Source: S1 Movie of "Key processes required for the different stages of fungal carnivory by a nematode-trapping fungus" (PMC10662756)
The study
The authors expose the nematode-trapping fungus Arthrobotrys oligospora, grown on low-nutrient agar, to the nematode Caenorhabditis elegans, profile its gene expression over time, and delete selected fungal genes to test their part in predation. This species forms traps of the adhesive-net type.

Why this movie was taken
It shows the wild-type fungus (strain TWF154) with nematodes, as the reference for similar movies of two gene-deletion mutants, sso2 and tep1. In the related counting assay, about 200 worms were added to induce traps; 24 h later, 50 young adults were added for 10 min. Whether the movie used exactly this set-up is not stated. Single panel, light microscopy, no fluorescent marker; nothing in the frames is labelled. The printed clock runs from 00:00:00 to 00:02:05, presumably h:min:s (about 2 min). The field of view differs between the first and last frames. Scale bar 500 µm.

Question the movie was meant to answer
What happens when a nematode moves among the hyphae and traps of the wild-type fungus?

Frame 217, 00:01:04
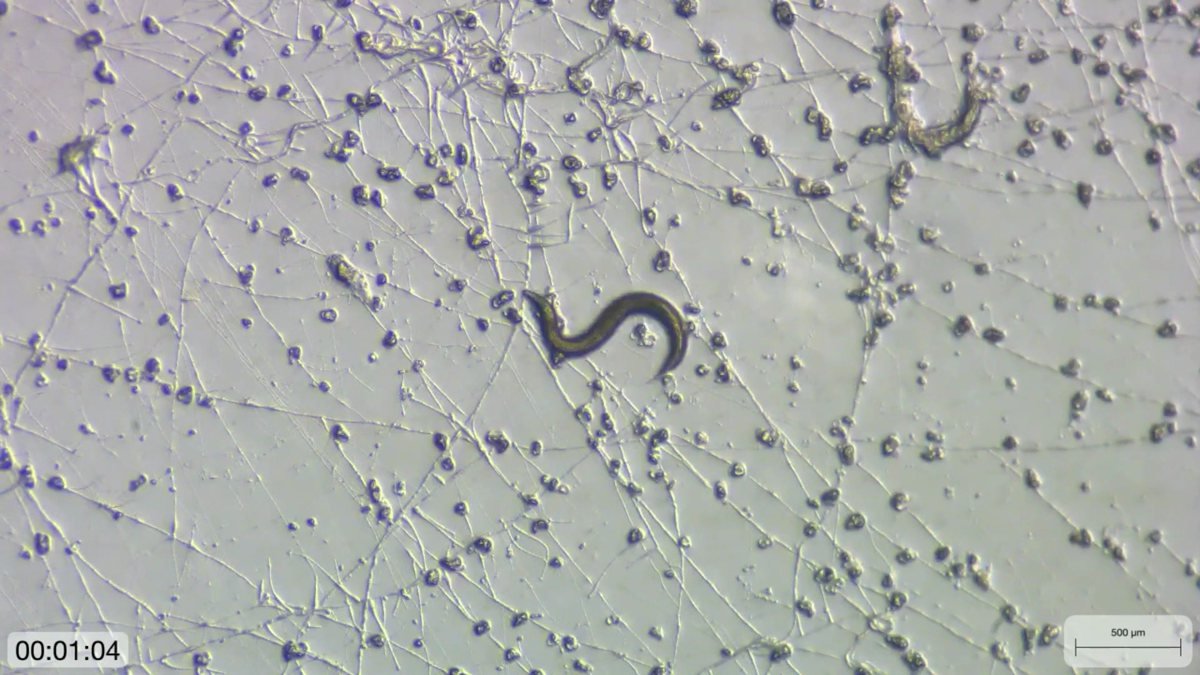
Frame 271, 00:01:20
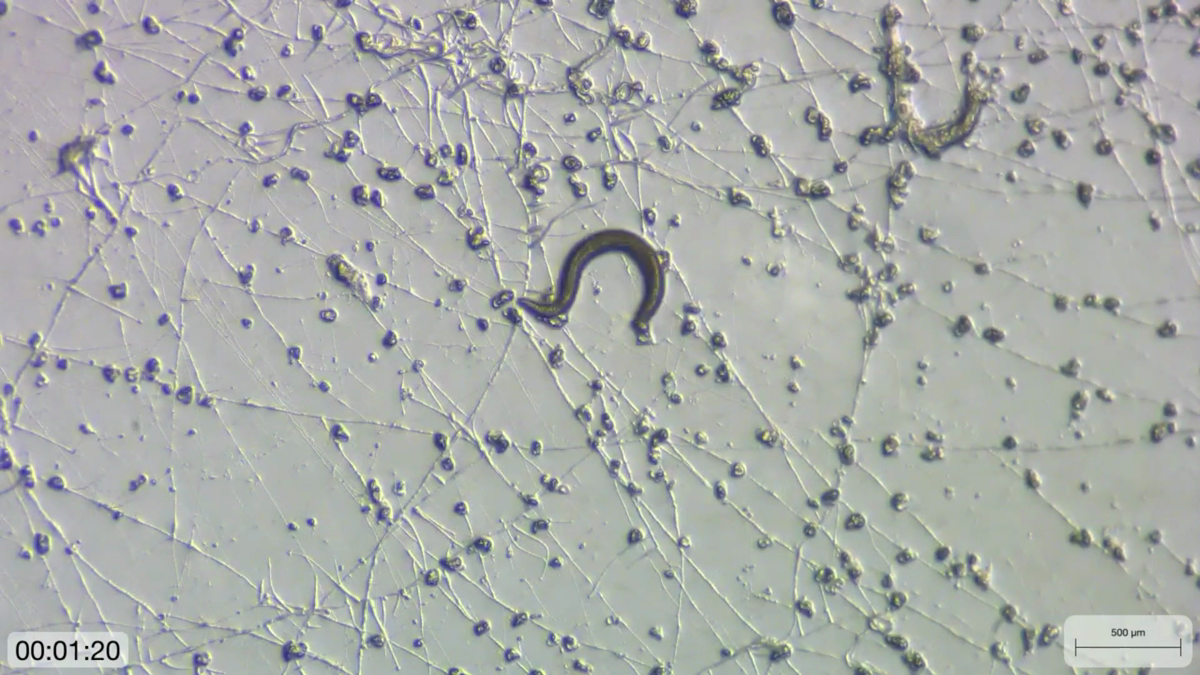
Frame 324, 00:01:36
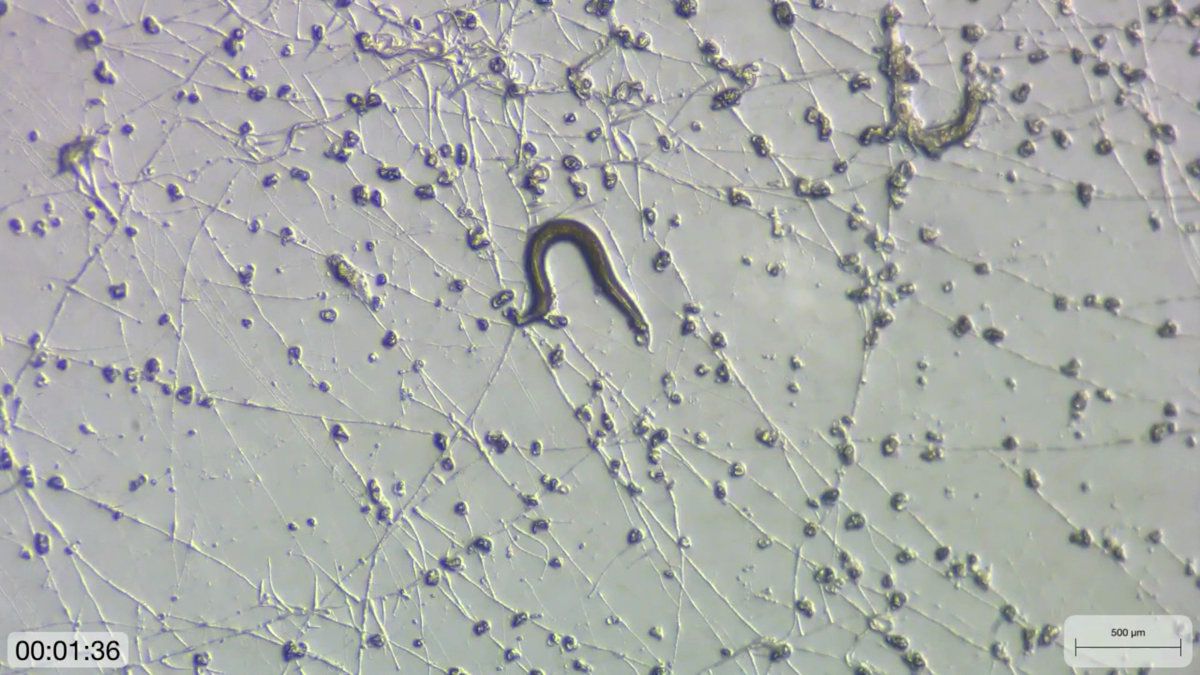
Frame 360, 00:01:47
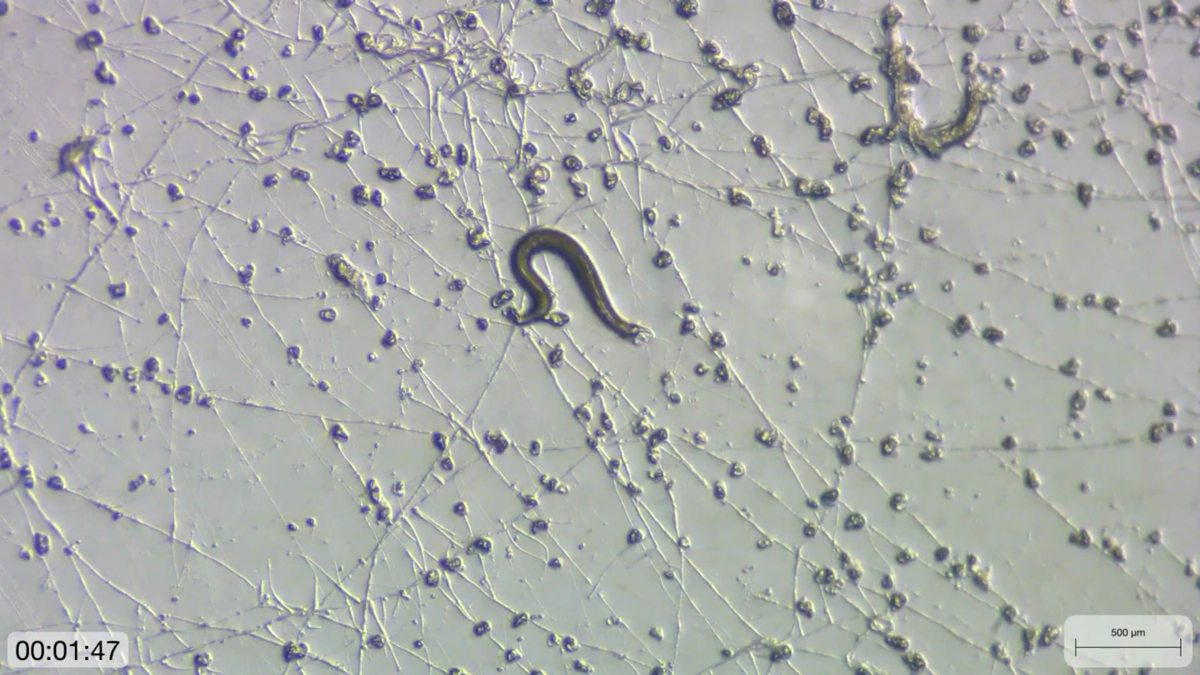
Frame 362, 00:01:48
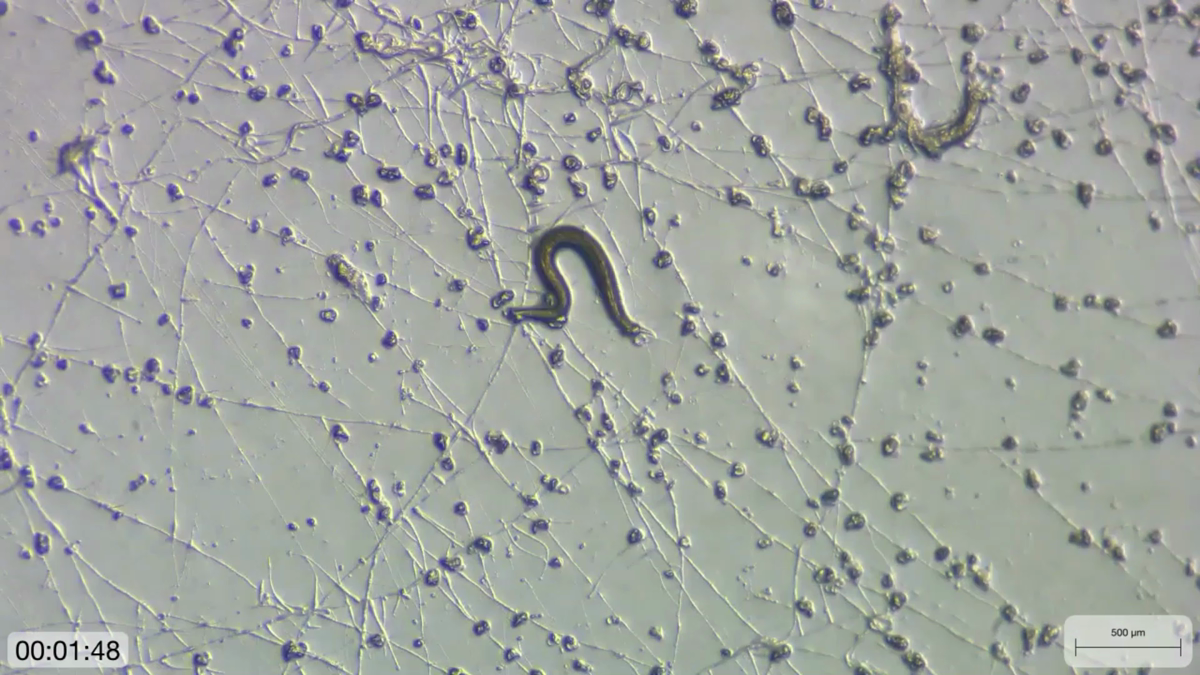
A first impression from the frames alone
The same single trap lets the flank go but keeps the tail, possibly by snaring it in a loop. Seen: at about 01:00 the adult's rear flank appears to lie over this isolated trap. By 01:04 the trap is bare inside the tail's curl. From about 01:13 the tail is on it and stays to the end. In several later views a small bright loop sits around or against the tail just ahead of the tip, with the thin tip projecting beyond it, and the loop turns and shifts with the tail. Because the trap is the same, a difference between good and bad traps is a poor explanation; the part of the body, the angle or the contact time probably matters. Inference: the slender tail may have slipped into or been wrapped by a trap loop, adding a mechanical snare to the glue. Established: adhesive nets are loops and are usually said to hold prey by glue. Glue building up after repeated contacts would also fit.

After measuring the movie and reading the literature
One trap, bent first, then holds tail
In one film of one worm, the same sticky fungal trap failed to hold the worm's side in about eleven overlaps and failed to hold its tail at least once, changed shape while the worm lay over it, and then kept hold of the tail to the end, with no clear sign that the tail had gone through a loop.

First, what could not be tested: whether the tail passes through a loop, and whether body part, trap state or contact time caused the hold. This is one worm, one trap and one lasting hold.

An adult C. elegans is dropped onto wild-type Arthrobotrys oligospora and is soon held by the head. Its free rear sweeps over a small isolated trap that can be followed at one place (drift below 1 px after frame 58). The picture refreshes only about once a second.

The core observation holds. The flank overlaps this trap in about eleven bouts and is held in none. At 1:13 the tail end is laid across it and stays in all 53 remaining updates while the worm thrashes.

Three details change the meaning. First, the trap does not stay in one state. It looks the same from about 0:21 to 0:54 (correlation 0.99), then changes while the worm lies over it at about 1:00-1:04 (0.80 with the old state, 0.998 with the new). Trap condition therefore cannot be excluded. Second, the tail also escapes, at frame 206 and probably 223: the tail was held in 1 of 3 or 4 contacts. Against 0 of about 11 for the flank, that is no reliable difference (p about 0.2-0.3). Third, the loop does not simply turn with the tail: in several views it points the same way while the tail pivots by some 40 degrees (by eye).

Is the tail snared? The visible open loop lies beside the tail; nothing passes through it. The second lobe is hidden. A tail-first thrust, an abrupt narrowing and the pivoting leave a collar possible; a tail at least as wide as the loop opening speaks against it, on one rough profile.

Glue over a better contact on an already restrained animal is the simpler account, but it is inferred. The paper's mutants form traps without Sso2 or TEP1, yet most worms escape, and in a related fungus unclosed traps still immobilise worms. Against a simple priming story, three contacts after the shape change also failed. The two mutant movies show no comparable tail capture, and there is no second wild-type movie.

The passages and figures examined in the source do not describe this sequence. That loop size should matter is already in print. What is left is modest: a filmed case in which capture, elsewhere called immediate, followed repeated failed contacts and a change in the trap.

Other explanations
1. Mechanical snare by the hidden upper lobe (about 15%). For: at 243 the tip points at the trap's left edge and one update later projects about 30 px beyond it, a tail-first thrust; the body narrows abruptly at the dot; the tail pivots about the hold. Against: the visible lumen is empty; the tail at 20-24 px from the tip is about 10-12 px wide including halo (one clean profile, frame 227) while the lumen is about 6-8 px by eye; only about 1 s was available. Halo and stretch make this weak evidence.

2. Priming by repeated contact or bending (about 10%). For: the trap changed about 9 s before the hold. Against: three later contacts still failed; one event.

3. Body-part preference of the glue (about 5%). For: flank 0 of about 11. Against: tail only 1 of 3-4, p about 0.2-0.3; a failed tail contact.

4. Some early 'releases' are projection only, the flank passing above or beside the trap (about 5% as the whole story, likely for part of them). Against: the worm changed the trap at 1:00-1:04.

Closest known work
Nearest: PMC8733638 (opened, passages). In Duddingtonia flagrans the authors already state that trap diameter should matter because worms could slip through rings too large or fail to enter ones too small; yet sipC mutants with mostly column-like traps remain adhesive and immobilise worms. Same: the idea that loop entry contributes. Left as new: only a filmed history of one A. oligospora trap that failed repeatedly, changed shape, then held.

PMC12237271 (opened, passages): nhr-66 worms escape A. oligospora traps at about 40% against 0% in wild type, so cuticle adhesion matters. It says wild-type worms are caught at once; the failed contacts here differ. No body-region data in the passages.

PMC12205622 (opened, passages): trapped worms struggle for about 15-20 min before quiescence; no release-then-capture sequence found.

PMC10662756 (source): capture 'immediate'; no single-contact data.

Searches returned no title or opening on tail versus flank holding; older, non-open literature was not reachable.

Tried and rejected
Automatic tail segmentation gave noisy masks; only one profile (frame 227) was clean, so tail-versus-lumen width is rough. Drift and splices were ruled out after frame 58. 'Same trap, so trap quality cannot matter' rejected: the trap changed before the hold. 'Loop around the tail' not supported for the visible lobe, open for the hidden one. 

Withdrawn from my first version: tep1 flank traps as a counterexample. In S4 traps lie against the flank for tens of seconds, but gaps open at some frames (357, 413) and attachment was not measured. Also withdrawn: 'tail and trap turn as one unit', and a constant look 'for 40 s' (the unchanged span is about 0:21-0:54).

